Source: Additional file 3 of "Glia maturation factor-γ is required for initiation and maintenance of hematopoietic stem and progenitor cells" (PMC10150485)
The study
The authors use antisense morpholinos (MOs) and mRNA injected into zebrafish embryos to test what the actin regulator gmfg does in the development of hematopoietic stem and progenitor cells, and whether it is connected to blood flow. For the blood flow part they inject a morpholino against tnnt2a, the gene behind the silent heart model, which lacks a heartbeat and circulation.

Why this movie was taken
It is the control for checking that model. It shows a live lcr:eGFP transgenic embryo injected with control MO, at 48 hours post fertilization (hpf); the next file shows the tnnt2a-MO counterpart. Green is eGFP from the lcr:eGFP transgene, used to follow erythrocytes (red blood cells). There is one panel, with no printed labels, clock or scale bar. The methods say lcr:eGFP embryos were anaesthetised with MS-222 and photographed on a fluorescence stereomicroscope; the settings for this movie, its frame interval, real duration and scale are not given.

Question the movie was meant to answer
In a control-injected embryo, do the labelled cells move, and if so where and how?

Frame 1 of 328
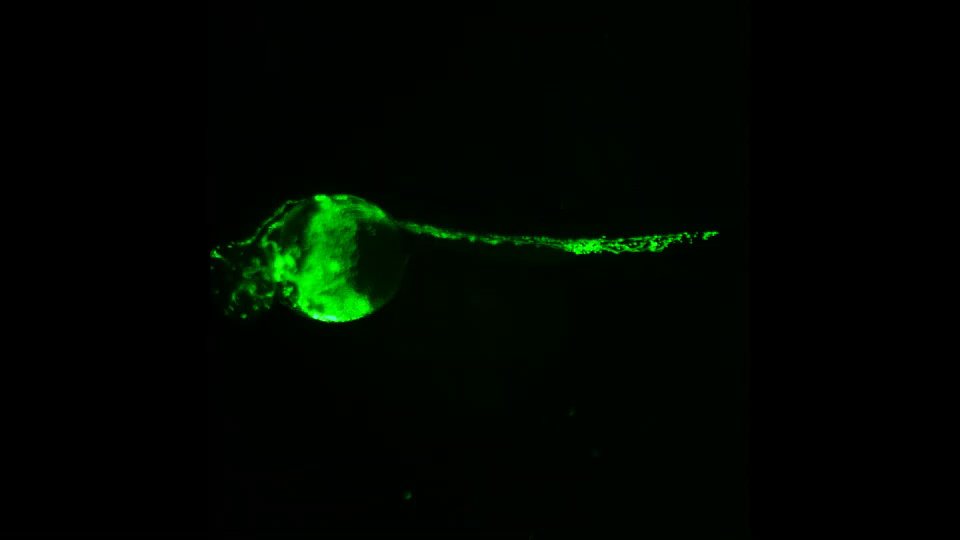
The subject is the circulating blood of a zebrafish embryo at 48 hpf, seen from the side with the head at one end and the tail at the other. The lcr:eGFP transgene uses globin locus control sequences to mark erythroid cells, which at this age are mostly primitive erythrocytes. Only blood cells are labelled, so the heart and vessel walls are invisible and the cells themselves trace the vessels.

In a normal embryo of this age, the heart drives blood into the head arteries and down the dorsal aorta; it turns back in the tail and returns through the caudal and cardinal veins. The common cardinal veins then carry it across the yolk to the heart. The experiment asks whether control-MO cells follow this circuit, as a baseline for tnnt2a knockdown, which stops the heartbeat by removing a cardiac troponin T.

Here the erythrocytes are already distributed through the body. A broad sheet covers the front of the yolk, probably the wide common cardinal vein, and leads into bright signal near the expected position of the heart. Cells also fill head vessels, a thin trunk track and a denser caudal region, probably the caudal vein plexus. This spread suggests circulation has been carrying them, but one frame cannot show flow.

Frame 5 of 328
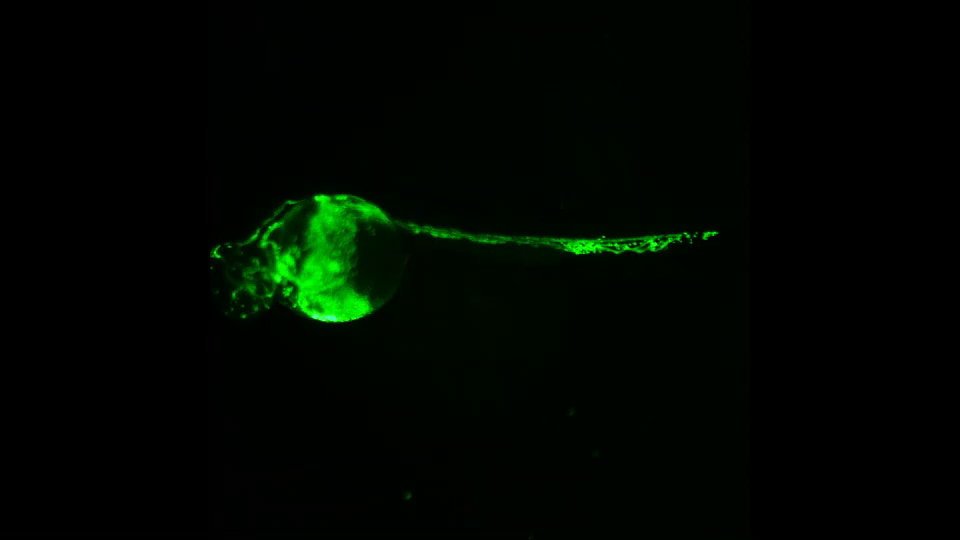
The heart is probably pumping, and erythrocytes are moving through the trunk and tail. The labelled blood near the heart changes shape while the yolk outline stays put: a bright strip on the head side thins as signal gathers in an adjoining patch. This fits blood shifting between filling and emptying chambers, although the unlabelled heart wall cannot be seen and the chambers cannot be told apart.

Downstream, erythrocytes that appeared as separate beads along the trunk now merge into smoother tracks, and many in the caudal region draw out into streaks. The cells themselves are unlikely to have stretched; they are probably travelling farther during each exposure, as expected when a heartbeat accelerates flow. Near the tail tip, cells remain point-like and in almost the same places, so they are slow or briefly stalled. The streaks show motion but not its direction, so artery and vein cannot yet be separated.

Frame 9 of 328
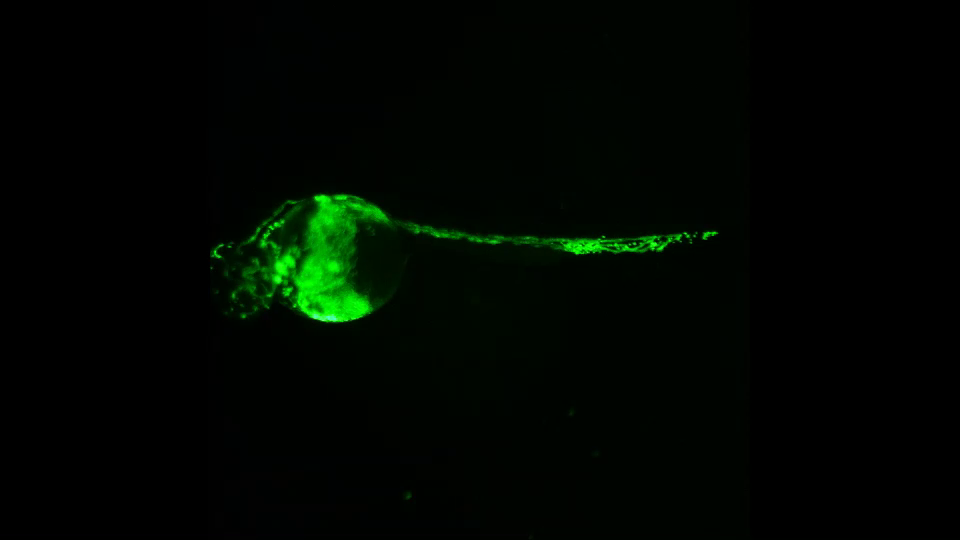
Erythrocyte flow is pulsatile, and the head is now in a slow phase while much of the tail still flows. In one vessel running up behind the head, cells that had blurred into a continuous track now show as a row of separate beads, so they have slowed almost to a stop within each exposure. The track beside it stays smoother, perhaps because it is a different type of vessel, such as a vein damping the pulse.

At the heart, blood that had bridged to the yolk sheet has drawn apart into rounded masses, with a dark gap between them and the sheet. The inflow end has probably emptied or squeezed shut, moving blood forward, though which chamber holds each mass remains unclear.

Caudal erythrocytes still form streaks, so the tail is not in step with the head; a pulse takes time to travel down the aorta, and venous return is steadier. Cells at the tail tip remain nearly stationary.

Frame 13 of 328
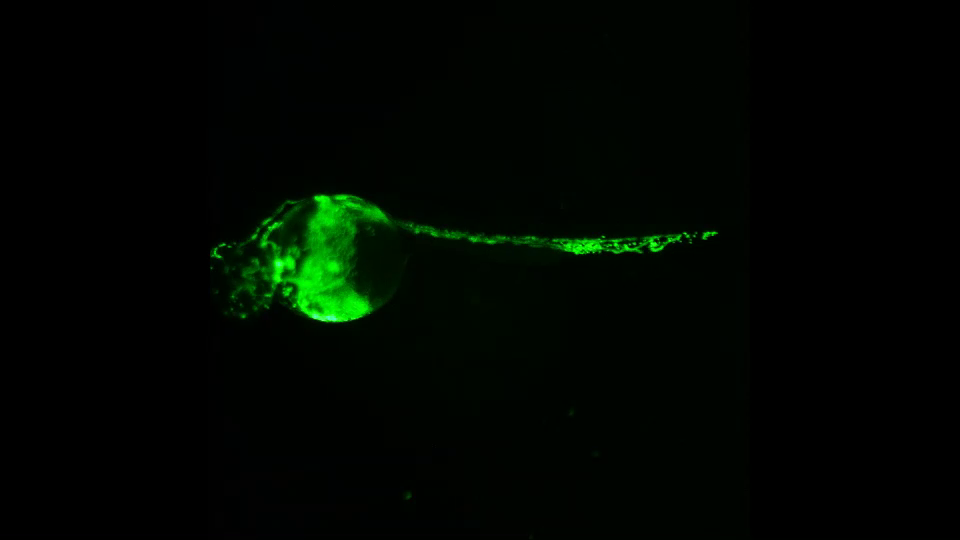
The heart is refilling from the yolk: erythrocytes again form a narrow bridge from the common cardinal vein sheet, across what was a dark gap, into the heart region. There the separate rounded masses have joined into an elongated strip on the head side, brightest at its dorsal end. A strip in this place thinned earlier, so its return supports a repeating cycle of filling and emptying. The bridge is probably the venous inflow to the atrium.

Behind the head, the cells that stood out as beads have blurred back into a more continuous track, so flow there has picked up. Faster head flow during inflow would fit a ventricle ejecting while the atrium fills, as in a normal heartbeat, but the chambers remain unresolved and the frames are too widely spaced to prove that timing.

Some caudal streaks now look shorter and more broken, suggesting that flow there is slowing as the head speeds up. The yolk sheet keeps its extent, consistent with a wide venous reservoir.

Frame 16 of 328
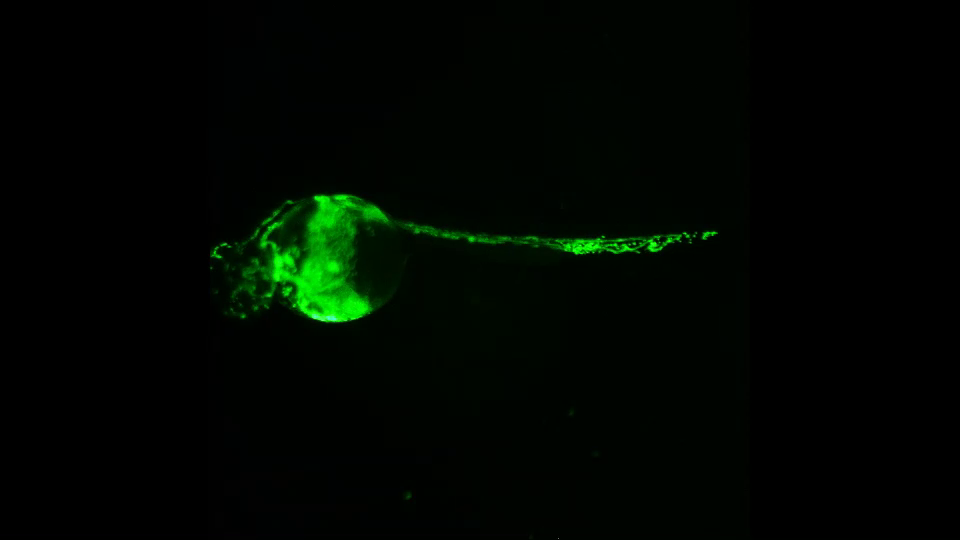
The heart is probably still filling, with more erythrocytes entering from the yolk. The narrow inflow bridge has broadened into a patch continuous with the common cardinal vein sheet. The head-side strip has lost its brightest dorsal spot but is still nearly full, while its neighbouring mass has lost its rounded outline and spread toward the inflow. Blood is being redistributed between heart compartments, perhaps as the atrium expands and the ventricle begins to empty, but the unlabelled walls leave that assignment open.

Erythrocytes behind the head remain blurred into smooth tracks, so flow there is still fairly fast. In the tail, the broken streaks seen before have joined into longer, thinner lines, especially along the dorsal side of the caudal region, and the trunk track has smoothed, suggesting that flow has picked up again. Tail acceleration after the head would fit a pulse travelling down the aorta, although these few exposures cannot establish the delay. Cells at the tail tip stay point-like and nearly fixed.

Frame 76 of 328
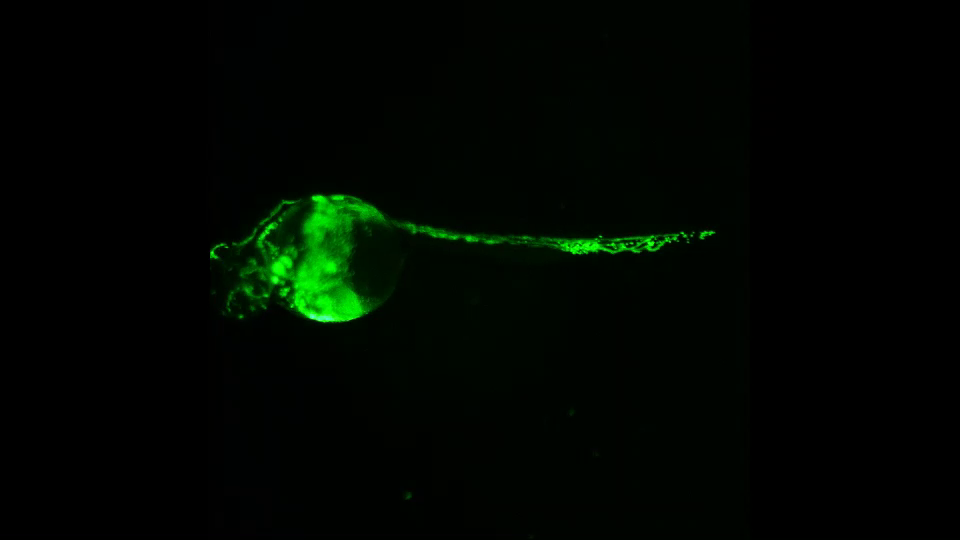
The heart is keeping a steady rhythm, and over the three to four beats since frame 16 it has driven erythrocytes around a recognisable circuit. Following the irregular pattern of cells from one exposure to the next now shows direction. Cells in the dorsal caudal track move toward the tail tip, so it is probably the dorsal aorta. Those in the ventral caudal and lower trunk tracks move toward the head, as in a vein. On the yolk, the common cardinal vein carries cells from dorsal to ventral, toward the cardiac inflow, more slowly than the tail veins. Cells fill these regions to a similar extent as before, so ejection and venous return are probably balanced.

When blood in the heart sits in rounded masses cut off from the yolk, as now, erythrocytes in the inner vessel behind the head stand out as slow beads. When the yolk bridge re-forms, that vessel blurs into a smooth track. This fits alternating chambers: the atrium fills while the ventricle ejects, then empties into the relaxed ventricle as arterial flow lulls. The inner vessel is therefore probably arterial. In the outer one, cells run from the front of the head back toward the yolk, so it is probably a vein.

Tail-tip cells have kept their places throughout, so they are stalled.

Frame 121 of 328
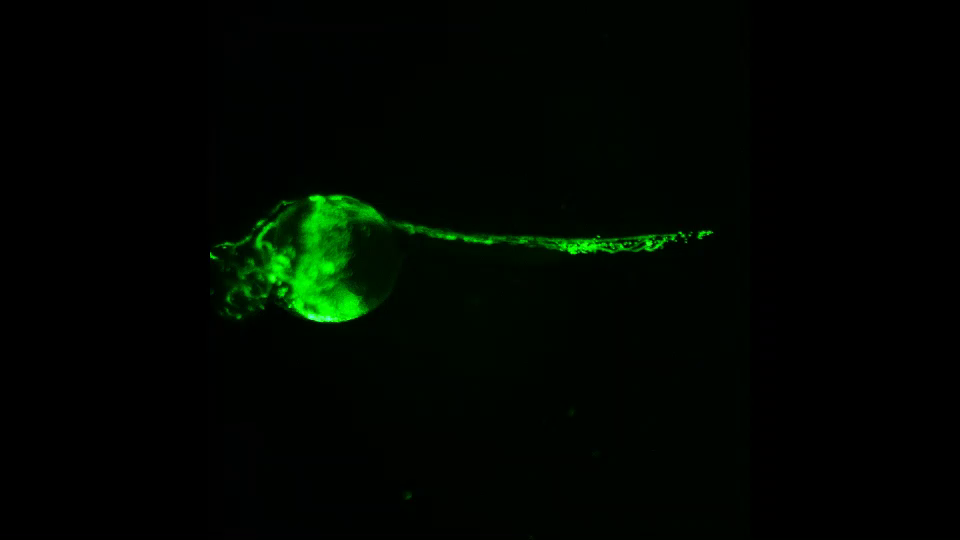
The heart is still beating in a regular two-stage cycle of about 17 frames, and the circulation has not visibly changed. Erythrocytes fill the yolk sheet, trunk and caudal plexus much as before, so two to three more beats have caused no net pooling or loss.

The order of events now helps identify the chambers. When the heart is cut off from the yolk, the head-side compartment becomes brightest, and erythrocytes in the inner vessel behind the head start to blur. That compartment then narrows and dims while the yolk bridge re-forms and, as now, broadens. The head-side compartment is therefore probably the ventricle, filled by the atrium before ejecting, and the yolk-side one the atrium.

The outer vessel now carries separate clumps of erythrocytes while the inner one runs smooth. The clumps travel from the front of the head back toward the dorsal end of the common cardinal vein, which supports a vein draining the head. The spacing of the cells there reflects uneven packing in the stream more than a pause in flow.

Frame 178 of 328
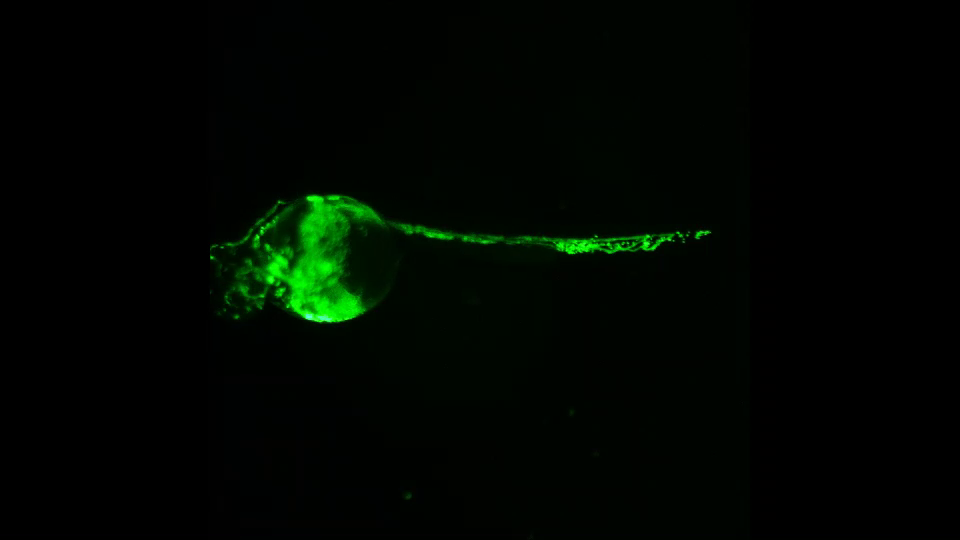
The heart is still repeating the same cycle, and the circulation is in a steady state. After about three more beats, erythrocytes occupy the yolk sheet, trunk and caudal plexus much as before, so venous return is still keeping pace with output.

The inner vessel behind the head is now in its slow phase, its cells resolved as beads, yet the inflow from the yolk to the heart is still open. Arterial flow therefore begins to slow shortly before the heart is cut off from the yolk, and the lull continues through the closure. The ventricle has probably finished ejecting while the atrium is still filling; in earlier beats the gap then opened and the head-side compartment brightened before the next ejection, as if the atrium had contracted.

Caudal erythrocytes still form streaks while head cells slow, as expected if the pulse reaches the tail later. Cells in the dorsal caudal vessel continue to move toward the tail tip and those in the ventral vessel back toward the head, so the artery and vein keep their opposite directions. The tail-tip cells have not moved along their vessel.

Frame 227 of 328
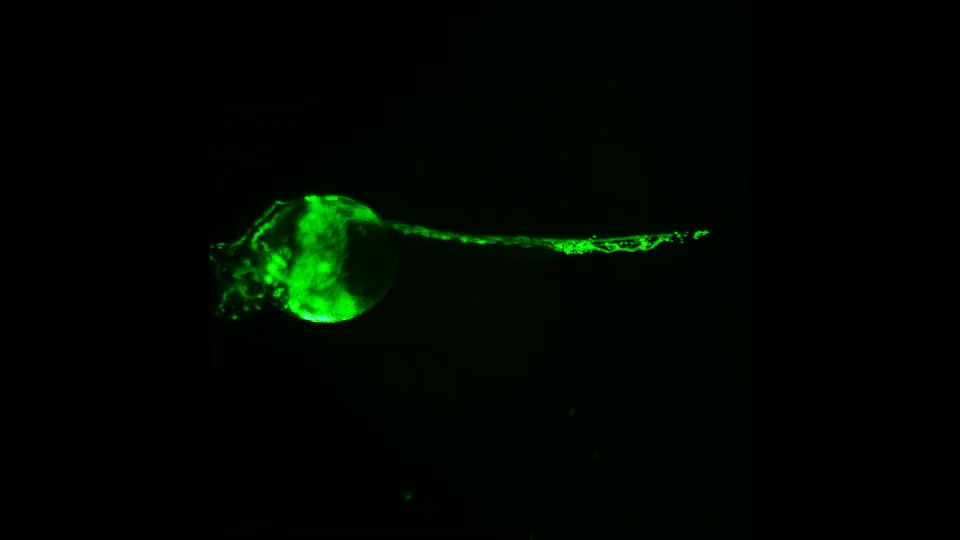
The heart is still driving a steady circulation, with the same order of events in each beat. When the blood first separates from the yolk, erythrocytes in the inner head vessel are slow beads; they then blur into a stream as the head-side compartment brightens. A thin yolk bridge returns at about that point and widens to the present broad inflow. The probable ventricle therefore seems to start ejecting at about the time, or just before, visible atrial filling resumes, as expected if contraction spreads from atrium to ventricle after a short delay.

Erythrocytes remain spread through trunk and tail, without lasting stasis or depletion apart from the stalled tail tip. Across the yolk, cells in the common cardinal vein keep sliding from dorsal to ventral, and those in the ventral pool creep forward and up toward the inflow. The pool keeps a dim gap near its front that has been there since the first frame, and its rear margin shifts only slightly. The vein is therefore a broad, slow channel feeding the heart, with no sign that its filling is changing.

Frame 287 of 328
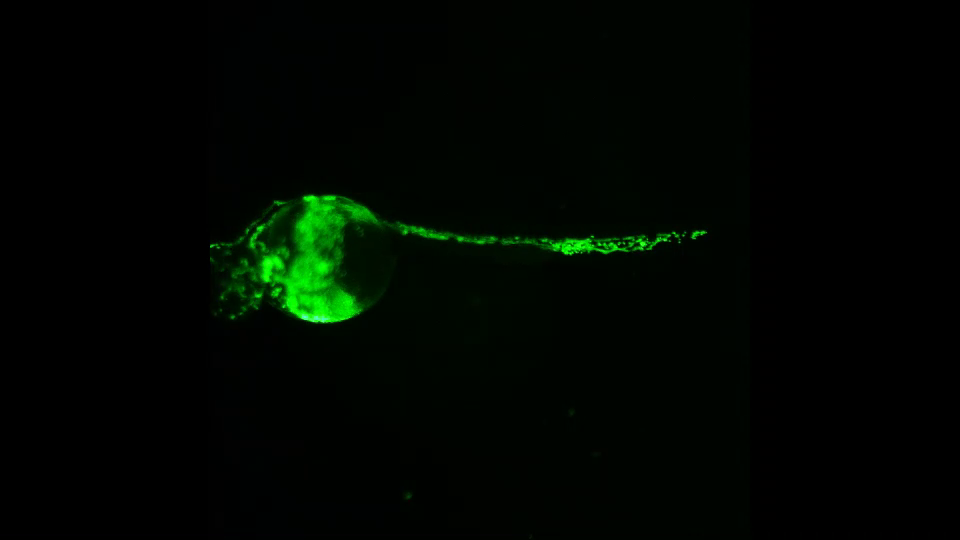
The heart is still driving a steady, pulsatile circulation. After three to four more beats, erythrocytes fill the yolk sheet, trunk and caudal plexus much as before, so output and venous return still appear balanced.

The heart is now early in ejection: the probable ventricle holds a bright strip of blood beside the rounded mass on its yolk side, and cells in the inner head vessel have just blurred from beads into a stream. The upper trunk and dorsal caudal cells, by contrast, have broken into separate points, so the aorta there is in its slow phase as the head accelerates. This is the reverse of frame 178, when tail cells streaked while head cells slowed, and strengthens the idea that each pulse reaches the tail later. Between pulses the aortic cells slow but still advance toward the tail, while cells in the lower trunk vein run headward at a nearly constant pace, so the pulse is largely damped by the time blood returns.

The dim gap in the ventral yolk pool has not grown, suggesting stable flow paths within the vein rather than progressive loss of filling. The tail-tip cells remain stalled.

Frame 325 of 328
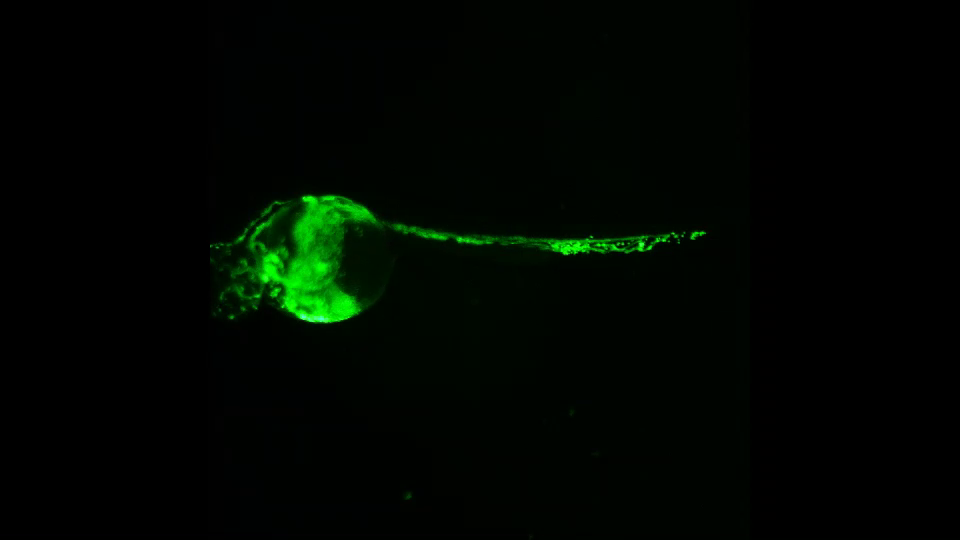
The heart is midway through ejection and the pulse has reached the tail, so head and trunk erythrocytes are now moving fast together. The yolk bridge has re-formed and broadened into the probable atrium, while cells in the inner head vessel remain blurred into a smooth stream. The upper trunk and dorsal caudal cells, separate points in frame 287, have merged into a thin continuous line along the probable dorsal aorta. The fast phases overlap, so the tail's delay is only part of a beat, about a quarter when all the cycles are compared, rather than the full opposition frame 287 might suggest.

Near the movie's end, the rhythm persists and erythrocytes still fill the yolk sheet, trunk and caudal plexus without lasting pooling or loss; the tail-tip cells have held their places throughout. Control-MO blood cells therefore do move: tailward in pulses along the aorta, headward in a steadier stream through the veins, and across the yolk to the heart. This is the baseline against which a tnnt2a knockdown should show stasis. The beat recurs about every 17 frames, but heart rate in real time is unknown.

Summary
The heart drives erythrocytes around a circuit in steady, repeated pulses. Frame intervals are not given, so times are frame numbers. The beat recurs about every 17 frames, roughly 19 beats in all, with about five distinct images per beat because each is repeated three or four times. In each beat, blood collects in rounded cardiac masses cut off from the yolk (frame 9), the head-side compartment brightens as a bridge from the common cardinal vein re-forms (frame 13), and the bridge broadens (frame 16). The head-side compartment then dims (frame 20), so the probable atrium refills as the probable ventricle empties. Erythrocytes in the inner head vessel alternate between slow beads and blurred streams in a fixed relation to this cycle, and the dorsal caudal vessel follows about a quarter of a beat later. The pattern continues to frame 325, with cells spread through yolk sheet, trunk and caudal plexus without lasting pooling or loss. Cells at the tail tip do not move. The whole embryo drifts slowly headward, which accounts for most of the apparent displacement of the yolk sheet.

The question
Yes, erythrocytes move in this control embryo, and most of the route can be followed. Cells in the upper trunk and dorsal caudal track move toward the tail in strong pulses, as in the dorsal aorta. Cells in the ventral caudal and lower trunk tracks move toward the head at a steadier pace, as in veins. Cells in the outer head vessel run back from the front of the head toward the yolk. The common cardinal vein carries cells from dorsal to ventral over the yolk, and the ventral pool moves forward and up toward the cardiac inflow. Direction in the inner head vessel is not resolved, and its arterial identity is inferred from its pulse. Vessel walls are unlabelled, and heart rate and speed in real units cannot be given. In the companion tnnt2a-MO file, by contrast, labelled cells sit in the trunk and tail and show only the slow drift, with no beat-like signal. Each file shows a single embryo.

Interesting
1. Tail-tip erythrocytes stay fixed for the whole movie while neighbouring caudal cells stream. The distal vessels may not yet be perfused, the cells may be trapped or attached, or anaesthesia may have weakened flow. The tnnt2a-MO embryo also has labelled cells far down the tail without flow, so cells there need not have been carried by blood. I am sure of the stalling, not its cause. A vessel reporter with injected fluorescent tracer, at several anaesthetic doses, would test this.

2. The pulse in the dorsal caudal vessel lags that in the inner head vessel by about a quarter of a beat (estimated 0.2 to 0.3). This could reflect pulse travel along a compliant aorta, or different pulse shapes in the two vessels. Confidence in the lag is fairly good, in its cause moderate. High-speed imaging at several points along the aorta, timed to ventricular contraction, would measure it.

3. The arterial pulse is largely lost on the venous side: aortic cell movement varies at least twofold within a beat, whereas lower trunk venous cells keep a nearly constant pace. In the wide common cardinal vein, cells slow to roughly a third of their caudal vein speed. The sloping bands in the kymograph remain after drift is removed, so they are moving blood. Branching through the plexus and the compliance of thin-walled veins may damp the pulse. Confidence in the pattern is fairly high, in the cause low. Fast imaging of aorta, plexus and vein together would show where the pulse is lost.

